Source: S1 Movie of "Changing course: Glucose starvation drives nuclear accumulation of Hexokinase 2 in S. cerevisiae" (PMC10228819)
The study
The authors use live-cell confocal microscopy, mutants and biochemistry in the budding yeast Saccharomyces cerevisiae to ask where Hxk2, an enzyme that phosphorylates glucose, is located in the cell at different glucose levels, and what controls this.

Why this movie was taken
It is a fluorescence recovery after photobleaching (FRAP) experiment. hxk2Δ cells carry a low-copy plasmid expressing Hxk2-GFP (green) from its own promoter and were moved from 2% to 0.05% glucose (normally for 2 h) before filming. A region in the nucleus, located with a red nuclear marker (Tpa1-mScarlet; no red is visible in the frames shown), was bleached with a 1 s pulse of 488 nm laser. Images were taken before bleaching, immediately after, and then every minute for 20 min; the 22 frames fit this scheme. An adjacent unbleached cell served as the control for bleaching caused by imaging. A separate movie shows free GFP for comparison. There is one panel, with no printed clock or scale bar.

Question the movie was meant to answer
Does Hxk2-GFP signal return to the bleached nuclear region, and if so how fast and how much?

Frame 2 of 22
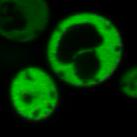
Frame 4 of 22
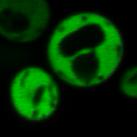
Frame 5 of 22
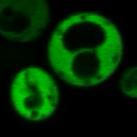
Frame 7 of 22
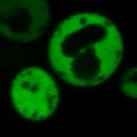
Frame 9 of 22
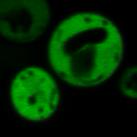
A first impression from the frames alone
A substantial nuclear Hxk2-GFP pool exchanges so slowly that it may still be filling when filming starts. Frames: before the pulse the nucleus holds about three quarters of the cytosolic level. Twenty minutes after the pulse it holds about a fifth, roughly 15% of the lost signal relative to cytosol. The presumed nucleus of the unbleached cell keeps about four fifths of its cytosol's signal. Inference: if this trickle is simple first-order entry, the half-time is of the order of an hour or more, comparable with the 2 h low-glucose shift. The nuclear pool may then not be at steady state, and its level would report time since the shift rather than a balance of fast import and export. The alternative is a pool already present in high glucose that hardly turns over. One cell cannot decide, and a small focus shift could account for part of the trickle.

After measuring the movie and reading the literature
Bleached nuclear hexokinase refills slowly; pool mostly filled
In this yeast cell the bleached nuclear hexokinase comes back very slowly, as the authors already reported, but their own curve shows that most of the rise seen in the first two hours after glucose loss is over within an hour, with a further rise at 4 to 8 hours whose size I could not see.

Two things limit the verdict. No movie tests filling and refilling in the same cells, and the paper's text says nuclear Hxk2 rises further at 4 and 8 hours after the shift, in a supplementary figure I could not open. A full steady state at 2 h is therefore not shown.

The observation holds in the one bleached cell. Its nucleus starts at 0.82 of the cytosol, drops to 0.11 and ends at 0.21: 14% of the lost signal, or about 9% after subtracting vacuole haze. Raw nuclear brightness gains only three grey levels while the cytosol fades by 39%, and the haze-subtracted ratio is nearly flat after frame 8, so the size of the trickle is uncertain. It survives fixed regions and removal of two doubtful frames. In the free-GFP movie one nucleus refills within a frame.

The inferred half-time is weaker. Forced to full recovery, this cell gives 85-137 minutes, but a quick rise to a low plateau leaves lower residuals. The cell is also unusually slow: 11.5 to 20.7% by the authors' formula, against about 24 to 47% for their mean of 25 cells.

The paper contains much of the reader's proposed test. Median nuclear/whole-cell ratio, 207-291 cells per time, goes from 0.64 to 1.03 in 30 minutes, then 1.09 and 1.13 at 60 and 120. By-eye readings give a half-time of 15 minutes (11-21); half-times of 60 minutes or more fit five to six times worse. So most of the rise seen by 2 h is already over at one hour. The hour-scale half-time fails; the softer idea, that level still depends on time since the shift, survives because of the later rise, whose cause is untested.

With constant first-order exchange, filling and refilling should share one half-time. The bleaching mean gives 38 minutes if full recovery is possible, 29 with an 85% ceiling and 19 with 68%. The pulse dimmed this cell's total to 0.68 and its cytosol median to 0.83, and the authors' neighbour-based normalization does not correct that. The mismatch may thus be a bleaching effect, but only the lower ceiling removes it. Throttled entry or a retained fraction remains possible, about 12%.

Slow exchange is stated and plotted in the source; slow pore crossing by large proteins is generally known. What remains new is a rate comparison from by-eye readings of different cells. Mechanism was not tested.

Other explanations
1. First reader's strong version: hour-scale half-time, pool still largely filling at 2 h. For: this 1 cell gives 85-137 min under forced full recovery; the text's further rise at 4-8 h. Against: Fig 2C cannot be fitted with 60-137 min; the 25-cell mean is about three times faster. About 7%. A slower second rise after 2 h is a separate, reported fact: it may be late filling, a changing set-point, or partly free GFP breakdown product from 8 h; not distinguished.
2. Mobile plus poorly exchanging nuclear fraction. For: free-plateau fits have lower residuals in this cell (12-21% mobile) and in the mean (plateau about 68% of initial). Against: the same shape follows from fluorescence lost in the pulse. About 15%; can coexist with the best explanation.
3. Pool already present in high glucose that hardly turns over. For: the high-glucose ratio is 57% of the 2 h ratio. Against: the authors attribute part of nuclear signal to background and describe Hxk2 as largely excluded. High-glucose turnover untested. About 5%.
4. Trickle entirely out-of-focus light or focus drift. For: raw gain of about 3 grey levels, haze-subtracted ratio flat after frame 8, blurred later frames. Against: rise survives haze subtraction, fixed ROIs and removal of frames 8-9; the 25-cell mean recovers. About 8% for this cell, low for the effect in general.

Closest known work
Nearest: PMC10228819 (source, opened): same movie, same measurement, same 'slow exchange' conclusion, with the time course. Left as new: only the comparison of filling and FRAP half-times and the note on the bleach ceiling, both inferences from by-eye readings.
PMC9437005 (opened in passages): large proteins cross nuclear pores unassisted given enough time; no sharp size limit. No Hxk2.
PMC10376917 (opened in passages): a 177 kDa reporter enters yeast nuclei slowly and is excluded at steady state. No Hxk2.
PMC7524853 (opened in passages): Mig1 peaks in the nucleus in about 30 min after sugar addition; no Hxk2 FRAP in passages seen.
PMC12152124 (opened in passages): cites the source for Hxk2 nuclear entry in low glucose; no exchange rate in passages seen.

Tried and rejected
- Half-time from this cell alone: slow full recovery and quick partial recovery cannot be separated.
- Vacuole as haze blank: lowers recovery to 8-9.5%, but the vacuole changes shape and focus.
- Fixed ROI in the S2 neighbour nucleus: N/C fell to about 0.7, most likely because the ROI left the nucleus; not used.
- Unbleached S1 cell as a steady-state test: nucleus clear only from about frame 12; too short.
- Bleach ceiling: 0.68 by total, 0.83 by cytosol median; they disagree and both are reported.
- Adding a linear drift to the Fig 2C fit: slope -0.0002 +/- 0.0011 per min, so six medians neither show nor exclude a drift.
- S2 Fig: not obtainable.
- Searches for another Hxk2 nuclear FRAP or exchange rate found none.

